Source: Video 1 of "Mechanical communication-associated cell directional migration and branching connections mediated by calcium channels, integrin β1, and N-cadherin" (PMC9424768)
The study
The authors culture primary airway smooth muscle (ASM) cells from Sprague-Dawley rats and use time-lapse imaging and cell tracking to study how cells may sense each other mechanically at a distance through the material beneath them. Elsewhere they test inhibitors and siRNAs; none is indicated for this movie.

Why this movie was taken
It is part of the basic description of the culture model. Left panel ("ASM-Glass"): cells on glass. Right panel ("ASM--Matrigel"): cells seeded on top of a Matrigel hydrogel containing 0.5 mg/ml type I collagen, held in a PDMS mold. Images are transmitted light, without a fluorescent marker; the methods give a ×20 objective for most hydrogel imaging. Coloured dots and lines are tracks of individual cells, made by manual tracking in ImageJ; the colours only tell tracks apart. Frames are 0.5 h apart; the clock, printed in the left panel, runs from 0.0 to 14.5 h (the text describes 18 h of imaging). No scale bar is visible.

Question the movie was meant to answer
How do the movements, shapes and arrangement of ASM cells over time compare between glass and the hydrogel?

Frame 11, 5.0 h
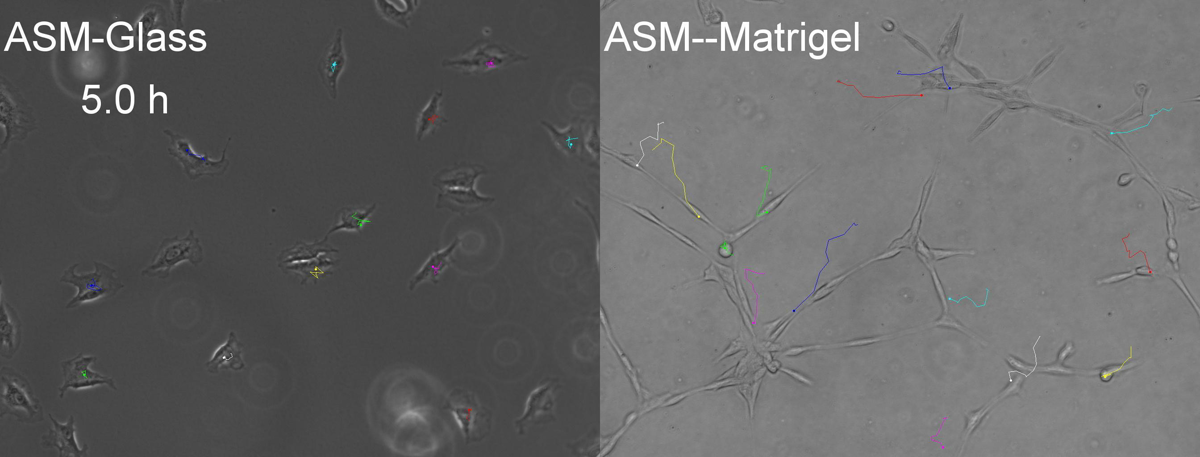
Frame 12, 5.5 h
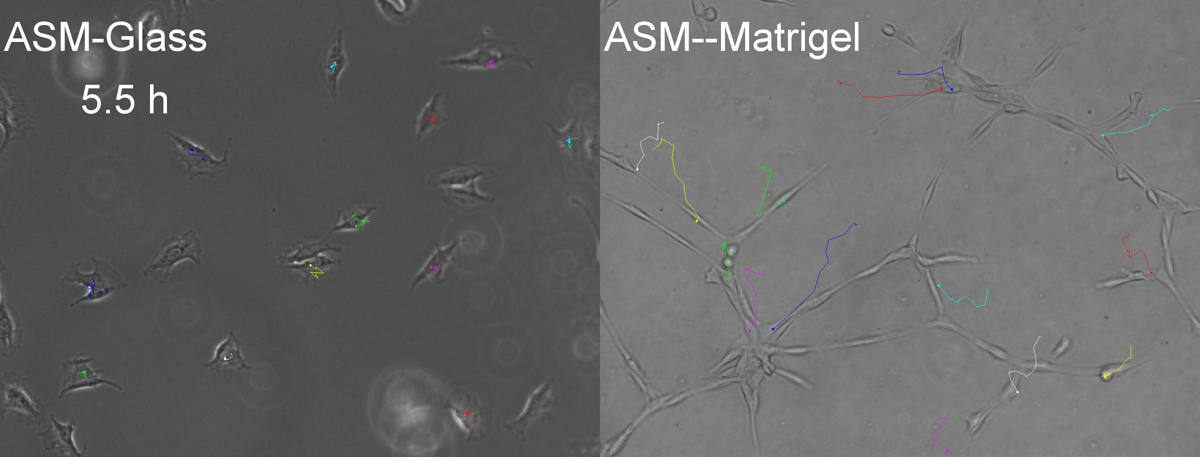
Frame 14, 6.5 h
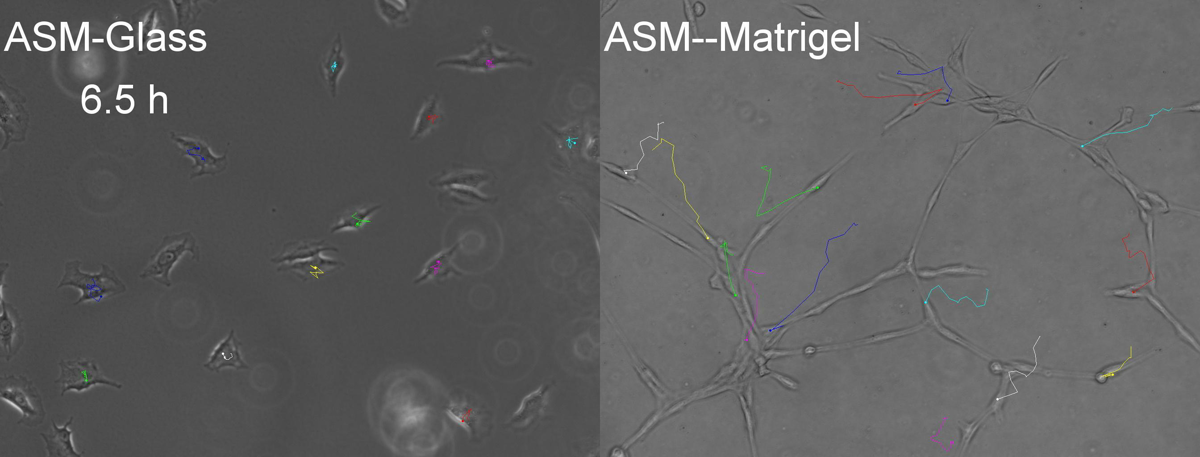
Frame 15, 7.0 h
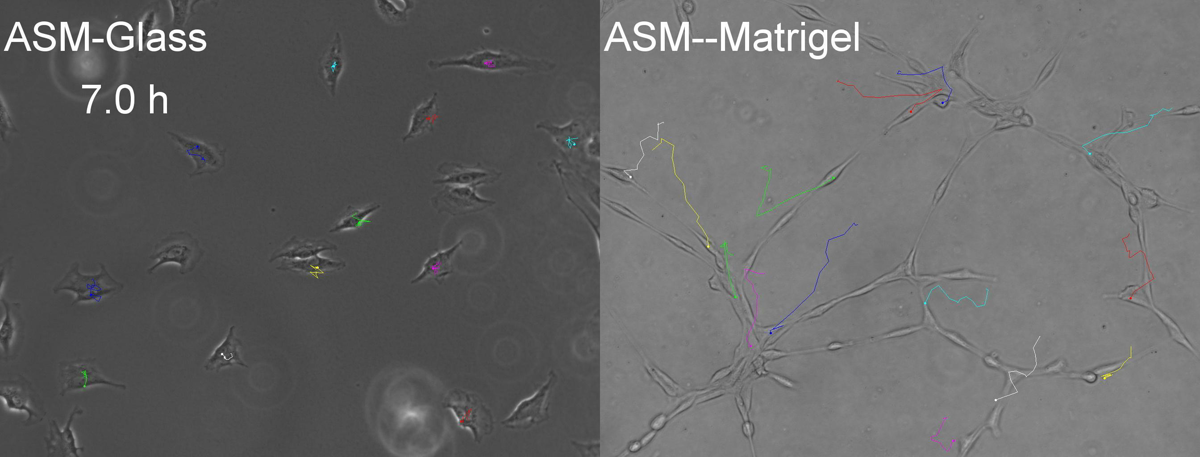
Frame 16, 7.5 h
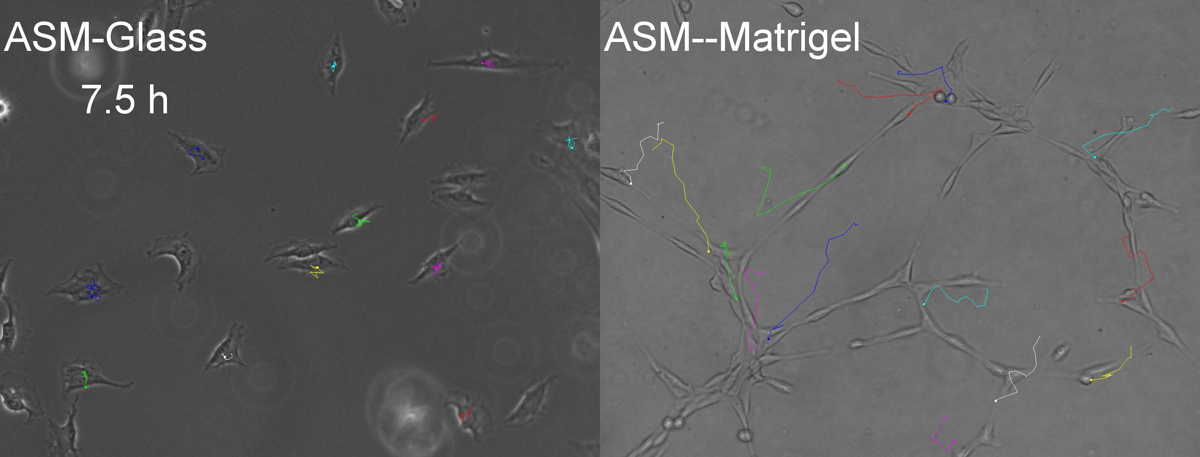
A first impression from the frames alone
Broken cell links re-form across nearly the same gaps, as if the gel keeps a record of the old path. Seen: the lower-right bridge opens at 5.0 h and is closed at 5.5 h, then opens at 10.0 h and is continuous by 12.0 h. The hub's right-hand strand parts at 7.5 h and is rejoined by 8.0 h. New processes grow in line with the lost strand. Known: contracting cells can align collagen, and cells follow aligned fibres. Inference: earlier traction leaves a lasting matrix track that outlives the contact. Short gaps, a residual thin process too faint to see, or a soluble cue could give the same result.

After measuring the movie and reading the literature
Broken cell strands rejoin; gel memory not shown
In three events, strands of muscle cells on a soft gel part and rejoin in nearly the same direction, but the gaps are shorter than a cell, one of the three is a cell dividing inside the strand, and the movie cannot tell whether the gel itself remembers the old path.

The test this idea needs, collagen or membrane imaged in the gap while a strand is broken, cannot be run on these transmitted-light movies. What can be checked is whether links part and rejoin, how, and whether the direction needs a memory.

The named links do part and rejoin, 3 of 3. The lower-right bridge opens at 5.0 h, is filled at 5.5 h and narrowly reopens at 6.0 h. The hub strand is open only at 7.5 h. The bridge opens again at 10.0 h and has a thin link at 12.0 h. Gaps are about 6-26 px, roughly micrometres.

Ordinary behaviour accounts for what is seen in part. In 1 of 3, the 10.0 h event, the junction cell rounds, becomes a pair and respreads: a division. A thread probably survived there, scoring 2.5-3.4 against at most 1.48 beyond free tips, although those controls lacked a neighbouring round cell. At 5.5 h the gap is filled by a cell body. Before 7.5 h one round cell moves along the strand; no pair is seen, so division is not shown there. At 5.0 h no thread was detected (p=0.53).

Direction does not decide. New strands lie 0.2-7° from the old, but the line between stumps is as close: nearer in the first event, equal in the second, slightly farther in the third, which mildly favours the old path. Two cases count against a needed memory. An upper link was replaced by another partner 13-20° off its old line, with weak fits in two frames. Two arms with no earlier strand seen grew in line within 4° and joined; one of their frames scored p=0.003, inside the halo range.

One of four other movies shows the same opening and closing. In Video3 one opening lies beside a dividing cell. In a second, no residue was found, and the old line was still empty by score after the strand looked closed, though nearby cells had moved.

The paper's text, four figures and three supplementary figures do not address link breakage. Respreading along retraction fibres is known (PMC7614879), as is permanent remodelling of Matrigel (PMC6327038). What remains new is only the setting. I give ordinary cell behaviour about 0.65 and a needed gel track about 0.1.

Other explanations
1. Lasting matrix track. For: Matrigel is permanently remodelled by cell networks (PMC6327038); C reforms slightly nearer the old line. Against: old path and direct line differ by only about 1-8°; the upper link reformed 13-20° off with another partner; two arms joined in line with no earlier strand seen. The needed test (aligned collagen in the gap) cannot be run. About 0.1 as the needed cause; a contribution is not excluded.
2. Link never fully broke. For: C f21-23 above halo. Against: A f11 and Video3 f34 empty. About 0.6 for C, open for B, unlikely for A but sub-resolution threads cannot be excluded. Compatible with the best explanation.
3. Present traction between facing cells, no memory. For: the unlinked arms grew collinear. Untested, as no force or gel strain was measured. About 0.3 as contributor.
4. Drift, focus or splicing. Gaps persist in flattened images beside sharp strands. Under 0.05.
5. Soluble attractant. No evidence either way.

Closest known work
Nearest: PMC7614879 (opened by keyword): retraction fibres give mitotic cells a memory of shape and daughters respread into the mother's footprint. Same sequence as C; differs in MCF10A cells, no strands. What is left as new is only the setting: a strand of smooth-muscle cells on gel that opens and closes around a division.
PMC6327038 (opened by keyword): endothelial networks permanently reorganise Matrigel; cells reseeded on pre-organised stiff matrix keep network-like morphology. Nearest to the memory idea; no single link followed through breakage in the passages read.
PMC8257581 (opened by keyword): MDCK footprints attract cells back; patterned lines, no gel strands.
PMC8956187 (opened by keyword): HT-1080 cells align collagen and reinforce their own persistence; no re-bridging in the passages read.
PMC11118126 (opened by keyword): same ASM assay; no passage on broken links returned.
PMC10431708 (abstract only): fibroblast membranous tracks guide cancer cells.

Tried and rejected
Residual-thread test: works on visible strands, but free-tip halo reaches 1.48, so B f16 is within halo, and A f13 and C f24-25 (1.50-1.65) sit too close to it to count as threads. Old path against direct line: does not discriminate in A-C. Gel-speck tracking: correlation fell to about 0.5 and mis-tracked at f18, so whether strands follow gel points is untested. Video3 residue: f25 p=0.057, f34 p=0.74, no support for a surviving thread. Full census of broken links: not done.

